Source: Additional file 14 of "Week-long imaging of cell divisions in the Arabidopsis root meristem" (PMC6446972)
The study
The authors set up long-term confocal imaging of living Arabidopsis thaliana seedling roots, grown between a coverslip and an agar block with fishing-line guides, with automated tracking of the tip. They use it to measure intervals between cell divisions in and around the root stem cell niche.

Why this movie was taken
It is an example of following one cell lineage, here an endodermal transit amplifying cell at position 3 (quiescent centre, QC, is position 0), marked by the arrowhead. Single panel. Red: 35S::H2B-mRFP1, nuclei. Cyan: pWOX5::GFP(ER), QC (GFP recoloured). Col-0 background, no treatment; the main films were taken in the dark. Confocal stacks were acquired about every 13 min with a 20x air objective at 2.5x zoom and registered to correct drift. The printed clock runs from 0 to 71 hours. No scale bar. Not stated for this file: which of the four films it comes from, whether it shows a single plane or a projection, and the time per movie frame.

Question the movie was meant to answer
Does the marked endodermal cell or its descendants divide during the film, and if so, when?

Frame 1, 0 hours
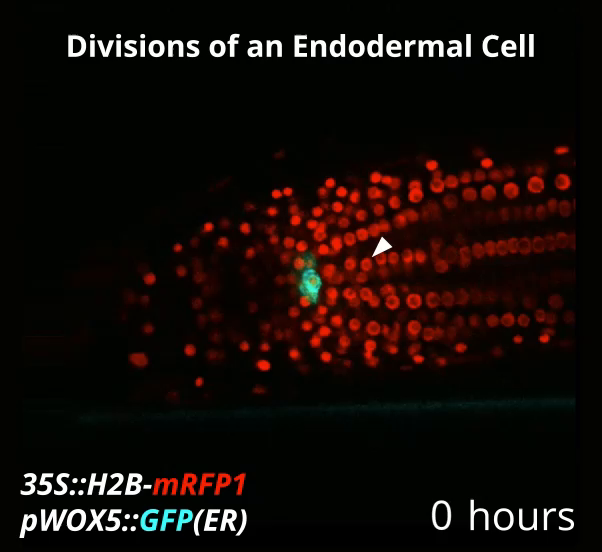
The Arabidopsis root meristem is a set of cell files built from stem cells around the rarely dividing quiescent centre (QC). From other work, QC signals help keep the adjoining initials undifferentiated. The cortex/endodermis initial yields a daughter that splits lengthwise to found the two ground-tissue files, and its endodermal descendants then act as transit amplifying cells, dividing mostly across the file while newer cells displace them shootward.

Here pWOX5 is active in a small group at the convergence of the files, strongly in one cell and weakly beside it, where ER-held GFP surrounds the nucleus. Root cap nuclei lie distally, scattered and widely spaced; shootward, H2B-mRFP1 picks out rows of closely spaced nuclei, as expected of short meristematic cells.

The marked endodermal cell sits about three nuclei from the QC, matching its stated position. Its nucleus is round with a darker centre, probably the nucleolus, from which chromatin is largely excluded. That indicates interphase: there is no condensed plate or separating pair, though H2B alone cannot distinguish G1, S or G2. Because its last division is unseen, its first division here will not give a full cycle length; only its daughters' divisions can.

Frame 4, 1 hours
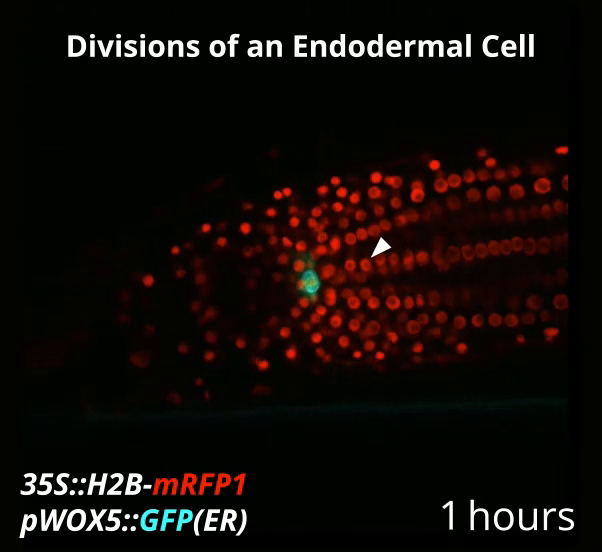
The meristem is actively dividing, while the marked endodermal cell stays in interphase: its nucleus remains single and round with a darker centre. In a neighbouring file on its outer side, toward the nearer root surface, a cell a few positions shootward of the QC completes chromosome segregation. The section grazes the outer layers here, with no stele in view, so that file is probably cortex or epidermis. The cell's large, round nucleus condenses into a plate lying across the file, then gives two small, closely spaced nuclei aligned along the file. That geometry indicates a transverse division, which adds a cell to the file rather than founding a new one. Near the root surface, a second cell separates its sister chromatin masses along the root axis, and they move further apart.

Passage from a round nucleus to a plate to two sister nuclei within about an hour shows that mitosis is brief, and only one or two stacks may catch it. In plant cells, a phragmoplast builds the new wall between sisters, though no marker shows it here. The neighbours' asynchrony suggests that each cell runs its own cycle.

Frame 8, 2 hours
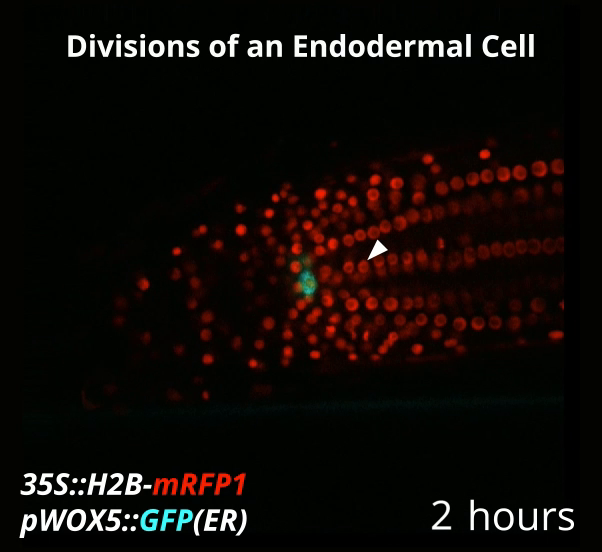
The marked endodermal cell remains in interphase, with one round nucleus and a darker nucleolar centre, so it has not divided in the first two hours. Cells around it keep cycling on their own schedules. About five nuclei shootward, a cell in the same row of small nuclei, so probably in the marked cell's own endodermal file, enters mitosis: its round nucleus has become a narrow chromatin plate set across the root axis, as in metaphase. A nearby nucleus one file outward, probably cortex, showed a similar plate earlier in the interval and then lost it, consistent with how briefly chromosomes stay aligned, although its daughters are not clearly resolved.

In the outer tissue on the marked cell's side of the root, probably epidermis or lateral root cap, a cell goes from a single plate to two parallel sister plates spaced along the root axis. Spindle forces are probably pulling the chromatids apart at anaphase, setting up another transverse division.

The pWOX5 domain is unchanged, and no mitotic figure appears in its strongly labelled cell.

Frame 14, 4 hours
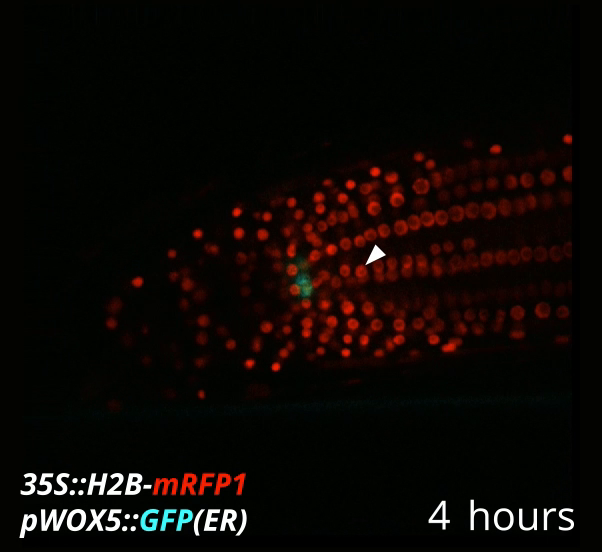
The marked endodermal cell is still in interphase at 4 hours, with one round nucleus around a darker nucleolar centre, so its first division has yet to come. Farther shootward, probably in its own file, the cell last seen in metaphase completes segregation: its plate is replaced by two small, round nuclei along the root axis. They stay separate, round and small, as expected when chromatin decondenses inside re-formed nuclear envelopes in new G1 daughters.

On the marked cell's flank, well shootward, another cell in an outer file condenses its chromosomes into a transverse plate, separates them into parallel sister plates, and ends with two small nuclei, all in under about an hour. The earlier outer-tissue anaphase pair has also rounded into two nuclei. Each division adds a cell along its own file.

The pWOX5 signal looks fainter and more spread between two cells, but other nuclei change in brightness too, so a shifted focal plane is likelier than lost promoter activity.

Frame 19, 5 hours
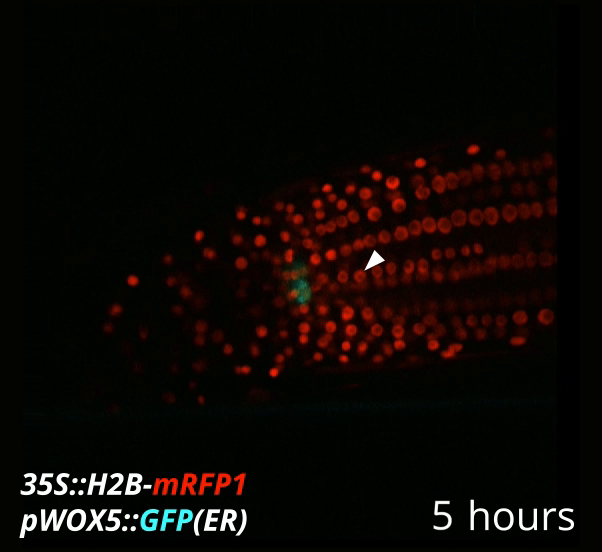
Two neighbouring cells on the distal face of the QC divide almost together, while the marked endodermal cell stays in interphase with one round nucleus. The dividing pair are probably columella initials, given their position between the pWOX5 domain and the root cap, although their overlap with the edge of the GFP signal leaves QC identity possible. Both start with round nuclei, compact their chromatin into narrow plates set across the root axis, then separate it into closely spaced sister masses along that axis, all within roughly an hour.

If they are initials, other work predicts that the sister touching the QC usually remains a stem cell while the distal one joins the columella; no fate marker tests that here. Their near-synchrony contrasts with the asynchrony noted earlier and may reflect a shared division history, or chance.

Shootward, probably in the marked cell's own file, one nucleus is replaced by two aligned along the axis, in the cell just beyond the pair born at about 2 hours. This is probably another transverse division whose metaphase was missed. The pWOX5 domain persists throughout.

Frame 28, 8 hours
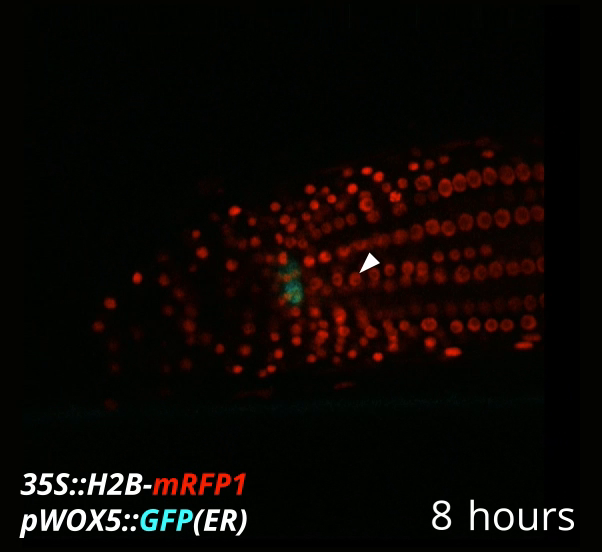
The marked endodermal cell is still in interphase at 8 hours, with one round nucleus around a darker nucleolar centre. No new nucleus has appeared between it and the QC, so neither it nor the resolved cells on its QC side have divided. Its current cycle therefore lasts at least 8 hours, while mitosis in its neighbours takes about one.

The outer layers keep proliferating one cell at a time. On one flank, a round nucleus gives two small sisters along the root axis by 6 hours, and these round up as chromatin probably decondenses. A nearby cell separates its own sister masses about an hour later. On the opposite flank, a third cell reaches anaphase around 7 hours, with two narrow plates that become two small nuclei. By 8 hours another outer cell has bright, clumped chromatin, probably prophase or prometaphase.

pWOX5 remains active in two adjoining cells. The weaker one is clear again, supporting a focal shift rather than promoter loss earlier.

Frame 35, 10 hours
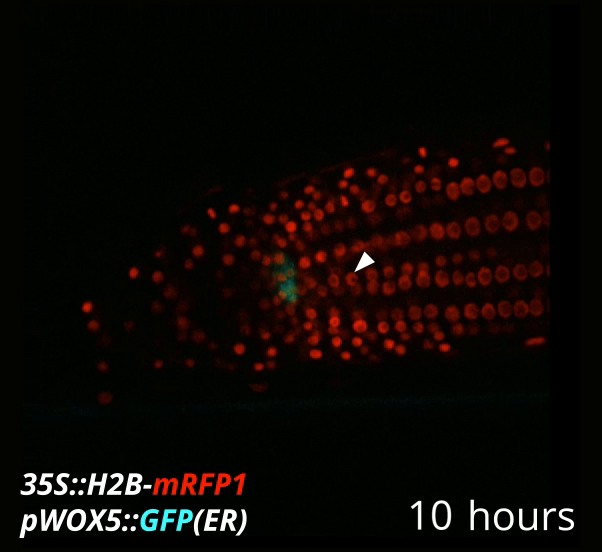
The marked endodermal cell remains in interphase at 10 hours, with a single round nucleus and darker centre, so its current cycle now exceeds 10 hours. Its neighbours show what to look for before it divides. Several positions shootward, in the adjoining outer file, probably cortex, a cell already has a large nucleus with mottled chromatin at 8 hours. It stays that way for about an hour, probably in late G2 or prophase, then forms a plate, separates it at about 9.5 hours and becomes two small nuclei. Preparation is visible for longer than segregation, and the marked nucleus does not yet show this enlarged, mottled state.

Outer-tissue cells on both flanks follow the same path, dividing transversely between about 9 and 10 hours. The cell with clumped chromatin at 8 hours completes anaphase by 9, confirming that it was in early mitosis. These divisions cluster in time across separate files, which may be chance. pWOX5 remains active in the QC.

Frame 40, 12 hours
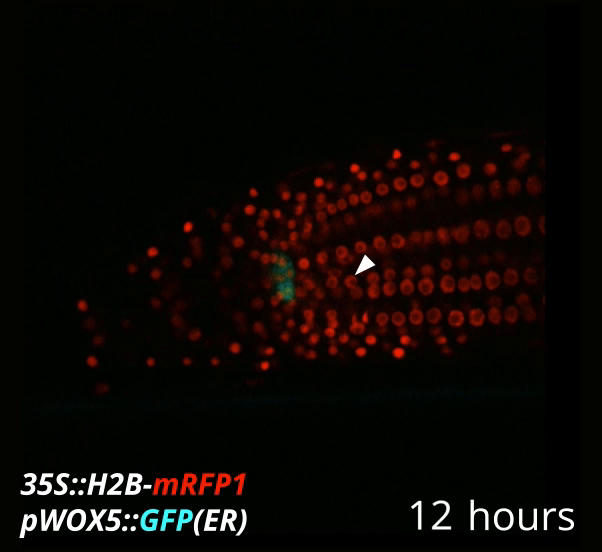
The marked endodermal cell still holds a single round nucleus with a darker centre, with no sign of early mitosis, so its current cycle now exceeds 12 hours. Growth looks slow beside division: the sisters born at about 9.5 hours, several positions shootward, remain a close pair with nuclei smaller than their neighbours', as expected if post-mitotic enlargement takes hours. They also lie slightly farther from the marked cell, probably because cells between them are elongating and pushing older cells shootward.

One file outward on the marked cell's side, probably cortex or epidermis, a cell at almost the same distance from the QC enters anaphase at 12 hours. Its round nucleus gives way to two narrow plates, spaced along the root axis, within one imaging interval, setting up a transverse division. Similar distance from the QC therefore does not synchronise the files.

On the opposite flank, nuclei swap across whole files together, which indicates a shifted optical section rather than divisions. pWOX5 remains active in the QC.

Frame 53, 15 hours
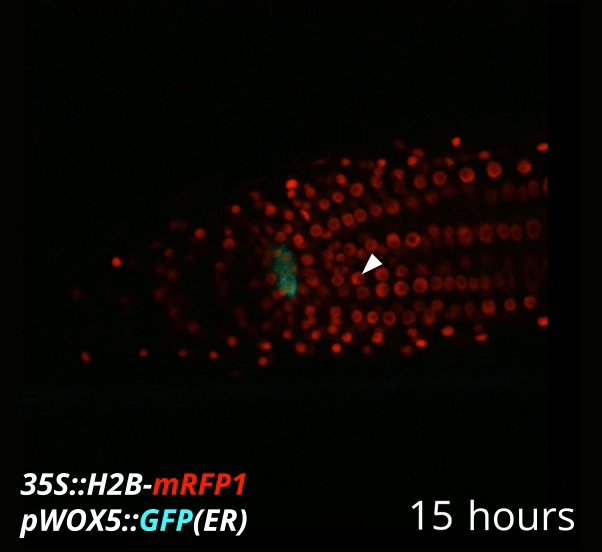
The marked endodermal cell is still in interphase at 15 hours, with one round nucleus, so its current cycle now exceeds 15 hours. In the adjoining outer file, probably cortex, two adjacent cells four and five nuclei shootward divide in succession. The nearer one aligns its chromosomes in a transverse plate at about 13 hours and becomes two small nuclei by 14. Its neighbour then forms a similar plate, and by 15 hours two small nuclei replace it. Four new nuclei therefore sit in a tight row, next to the pair born at about 9.5 hours, turning three cells into six in roughly six hours. Such clustering probably reflects shared ancestry, though chance or a local signal could also explain it. None of it involves the marked cell's own file.

A file on the other side of the marked one, probably ground tissue that the section grazes over the stele, also shows a metaphase plate at 13 hours, followed by a close pair of nuclei. At 15 hours a plate-like figure appears in outer tissue near the QC, where pWOX5 remains active.

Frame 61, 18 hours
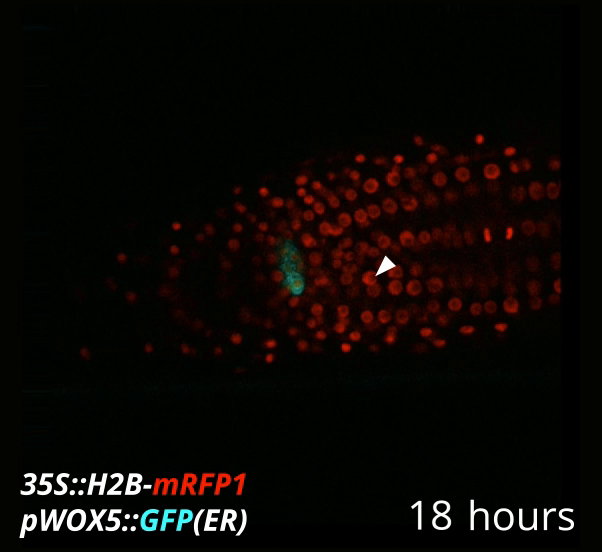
The marked endodermal cell remains in interphase, with a single round nucleus that has neither condensed nor split, so its current cycle now exceeds 18 hours. Its nucleus looks slightly brighter, but this alone does not show G2 entry.

Division is instead most evident in the file on the other side of the marked one, probably ground tissue seen where the section grazes it over the stele. A cell not far shootward of the marked cell's level forms a transverse chromatin plate at about 16 hours and becomes two small nuclei by 17. Much further shootward, a cell whose large, round nucleus was still intact shortly before shows two bright, parallel plates at 18 hours. Their wide separation suggests late anaphase, with the spindle having drawn the chromatids toward opposite ends of a long cell. One outer-layer cell on that side has probably also just divided, leaving two narrow, closely spaced nuclei.

The tight row born in the adjoining outer file fades as a group, suggesting a focal shift. pWOX5 stays active in the QC.

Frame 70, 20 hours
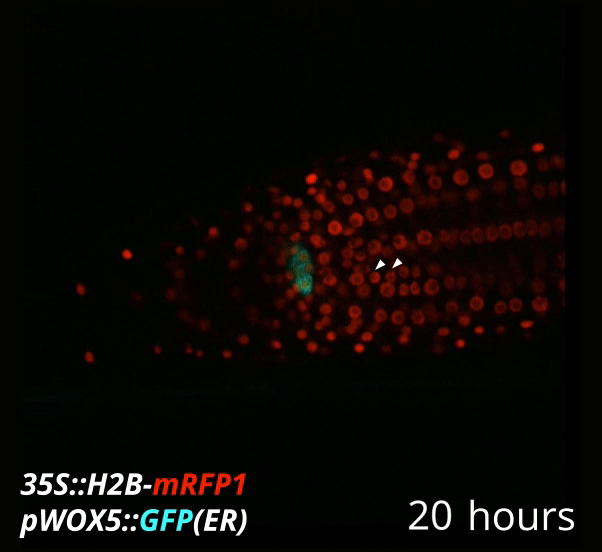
The marked endodermal cell divides between 19 and 20 hours. It still has one large, round nucleus at 19 hours, then shows two bright, parallel chromatin plates separated along the root axis, as in anaphase. By 20 hours these have rounded into two small nuclei, as expected when chromatin decondenses in new G1 daughters. The transverse division adds a cell to the file. The first cycle lasted at least about 19 hours, but the daughters now have a known birth time, so their next divisions can give full cycle lengths. The nuclear brightening at 18 hours may have reflected approaching mitosis, though focus could also explain it.

Its neighbours divide too. The next cell shootward, apparently in the same file, reached anaphase less than an hour earlier. Two cells in the adjoining outer file, probably cortex, also divide: one at 19 hours, and one closer to the marked cell by 20. Shared ancestry could explain the timing within the endodermal file, but a local cue or chance may account for the clustering across files.

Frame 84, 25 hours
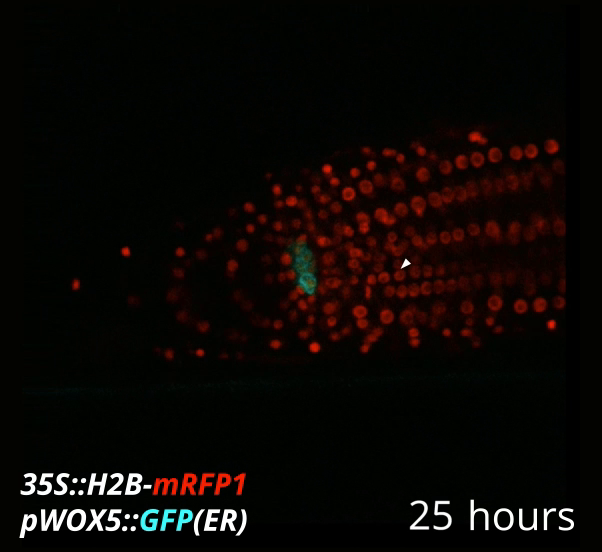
The marked cell's daughters are in interphase about five hours after birth, with small, round nuclei. From 23 hours the arrowhead follows only the shootward daughter, although its sister remains visible on the QC side. Neither daughter has divided, so the new cycle exceeds five hours.

The cell next toward the QC in the same file enters mitosis at 24 hours. Its large, round nucleus has become a transverse chromatin plate, and within one imaging interval two small nuclei replace it. With the shootward neighbour and the marked cell dividing near 19 hours, division has progressed toward the QC. Staggered birth times could produce this order, but three events cannot establish it.

In the adjoining outer file, probably cortex, the two large-nucleated cells flanking a small pair condense their chromosomes at 22 hours and complete segregation within the hour, leaving a tight row of about six small nuclei. On the other side of the marked file, the file grazed over the stele, probably ground tissue, also divides at 21 and 22 hours. pWOX5 stays active in the QC.

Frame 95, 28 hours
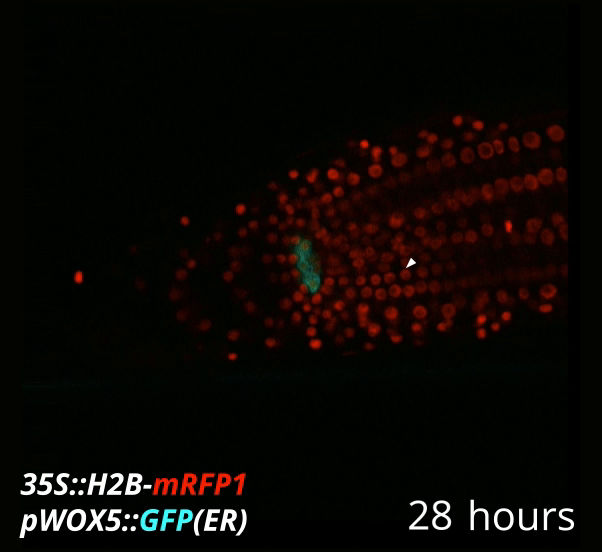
The marked daughter stays in interphase with one small, round nucleus, so its cycle now exceeds about eight hours. Five or so nuclei lie between it and the QC, up from about two at the start, which fits divisions on its QC side, including its own, moving it along the lineage.

In the adjoining outer file, probably cortex, the cell at the QC end is in metaphase at 25 hours. Its plate is then replaced by small, round nuclei, probably two daughters. Around 26 hours a stele cell near the QC goes from plate to paired sister masses along the root axis, so the vascular files are proliferating too.

Outer cells on both flanks reach anaphase around 27 hours and form small daughter nuclei by 28. Well shootward, in the file grazed near the root's midline, a large nucleus looks bright and mottled for about an hour, then becomes a transverse metaphase plate at 28 hours, supporting slow chromatin preparation before rapid segregation. Its nucleus is as large as those of dividing ground-tissue cells, so it is probably ground tissue lying over the stele. pWOX5 remains active in the QC.

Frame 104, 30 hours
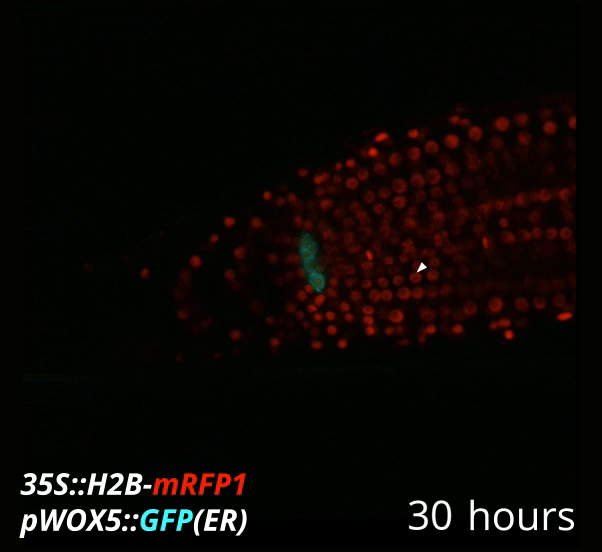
The marked daughter remains in interphase with one round nucleus, so its cycle now exceeds about ten hours. About five nuclei still separate it from the QC, and no new division is evident between them.

Division instead runs along the midline file. The cell in metaphase at 28 hours separates its chromatids within one stack. The next cell shootward, whose large nucleus was already mottled, forms its own plate and segregates within the same hour, so small nuclei stand in a row by 29. Their large nuclei before division favour ground tissue grazed over the stele, though without a layer marker a pericycle file is possible. On the marked cell's flank, a bright nucleus near the surface reaches anaphase around 29 hours. By 30 hours, two narrow plates lie across the root axis deeper in the tissue, one nearer the QC and one shootward of the marked cell, suggesting vascular cells entering metaphase as more of the stele comes into the section.

Distally, an isolated root cap nucleus fades to near nothing. Cap cells do die and are shed, but the optical section also shifts here, so nuclear breakdown is unproven. pWOX5 stays active in the QC.

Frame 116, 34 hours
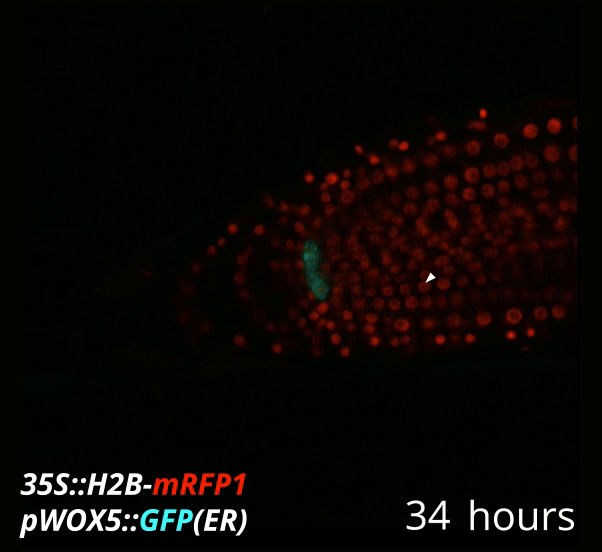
The marked daughter stays in interphase, its single round nucleus neither condensing nor splitting, so its cycle now exceeds about 14 hours. The next cell shootward in its file, which divided at nearly the same time, also keeps one round nucleus. About five nuclei still lie between the marked cell and the QC, with no division evident among them.

Inner cells keep proliferating. Of the two plates seen at 30 hours, the shootward one parts into two plates along the root axis within one imaging interval and leaves two small nuclei by 31; the daughters nearer the QC cannot be picked out in the crowded vascular tissue. Around 33 hours, an outer-layer cell on the marked flank shows sister masses in anaphase. So does a stele cell slightly shootward of the marked cell's level, with two small, compact masses separated along the root axis that are no longer distinct by 34.

A distal root cap nucleus fades progressively over these hours. Cap cell death is possible, but neighbouring cap nuclei dim too. Whole files also give way to crowded vascular nuclei by 34 hours, as expected if the optical section is passing from ground tissue into the stele. pWOX5 stays active in the QC.

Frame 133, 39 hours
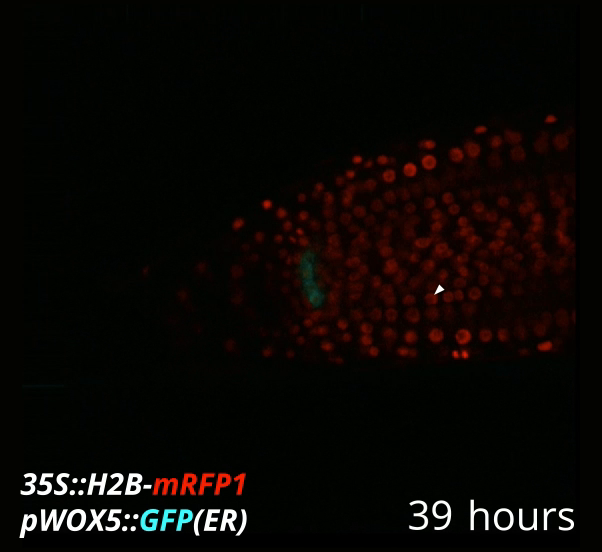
The marked daughter remains in interphase with one round nucleus, so its cycle now exceeds about 19 hours. Its shootward neighbour in the same file divides first. That cell's nucleus turns bright and clumped at 37 hours, and by 38 two small nuclei sit side by side along the file and persist at 39. If this neighbour was born in the division just before the marked cell's near 19 hours, its full cycle took roughly 18 to 19 hours. The shootward-first order seen in that earlier round has therefore held, probably because cells inherit staggered birth times and have similar cycle lengths.

Just inside the file, a stele cell shows two parallel plates at 38 hours, as in anaphase. On the same flank, a large outer-file nucleus looks mottled at 35 hours, condenses by 36 and is replaced by a close pair of nuclei by 37; a cell at the surface is in anaphase at 39. GFP in the QC looks dimmer, but a focal shift could explain this.

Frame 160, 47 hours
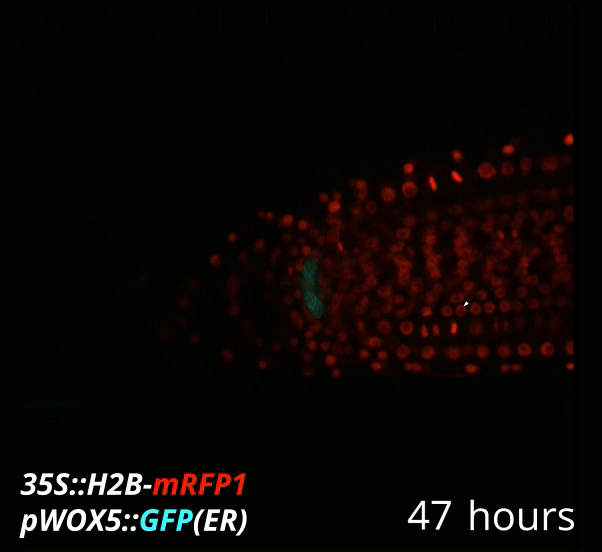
The marked endodermal cell completes its first measurable cycle. Its single interphase nucleus at 40 hours looks mottled by 41, becomes a transverse metaphase plate just before 42, and is replaced by two small, round nuclei along the file within one imaging interval. Born at about 19.5 hours, it cycled for about 22 to 23. The shootward neighbour divided about four hours earlier, although their births were less than an hour apart, so cycle length probably varies between cells even within a file. The new sisters remain in interphase at 47 hours, and the lineage continues through the shootward one.

The marked cell's own probable sister, next to it on the QC side since 19.5 hours, does not divide with it. It keeps one large nucleus past 42 hours and only at 47 looks condensed, so its cycle already exceeds 27 hours. From other work, meristem cells divide faster as they move away from the QC, largely by shortening G1 [PMC10760015], which fits the slower QC-side sister.

Another cell farther shootward in the file is also in metaphase at 42 hours. At 47, the adjoining outer file, probably cortex, shows parallel anaphase-like plates beside a metaphase plate, and two neighbouring outer cells on the opposite flank probably reach metaphase together. Such clustering fits shared ancestry, but does not prove it. pWOX5 remains active in the QC.

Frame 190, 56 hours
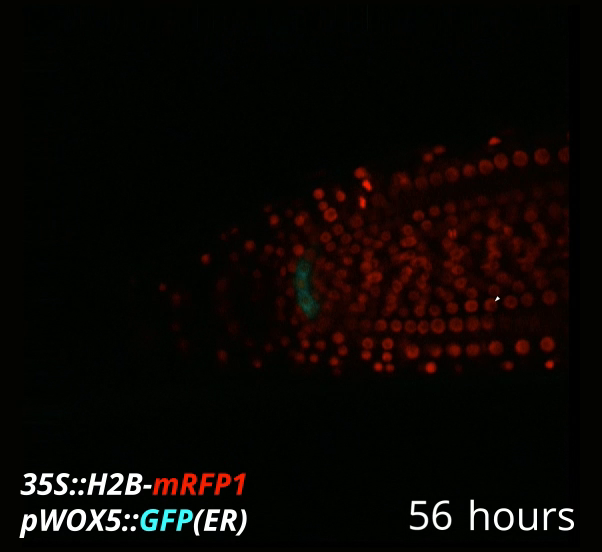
The marked endodermal cell is growing rather than dividing. It keeps one round nucleus throughout, so its second measurable cycle, begun near 42 hours, now exceeds 14. Nuclei around it in the file spread apart by about a third and the cell moves away from the QC, as expected when cells enlarge in G1 to G2 and newer cells push them shootward.

Just after 47 hours, the probable sister from the 19.5-hour division separates into two plates along the file and leaves two small nuclei. Its cycle took about 28 hours, some five longer than the marked cell's, although both were born together.

Other neighbours finish the clustered divisions. The cortical figures of 47 hours become a row of small, round nuclei by 49; a larger cell at that row's QC end condenses at 51 and reaches anaphase at 52, and another mitotic figure appears nearer the QC at 54. The opposite outer file's paired plates also give round daughters.

On the marked flank near the QC, outer nuclei form a compact block by 53 hours. The one segregation visible there, at 52, separates sister masses along the root axis, above two nuclei already present, so their radial stacking is not evidence of a new periclinal division. Across the root, two neighbouring outer cells have condensed chromatin at 56, while a stele cell is in anaphase. pWOX5 stays active in the QC.

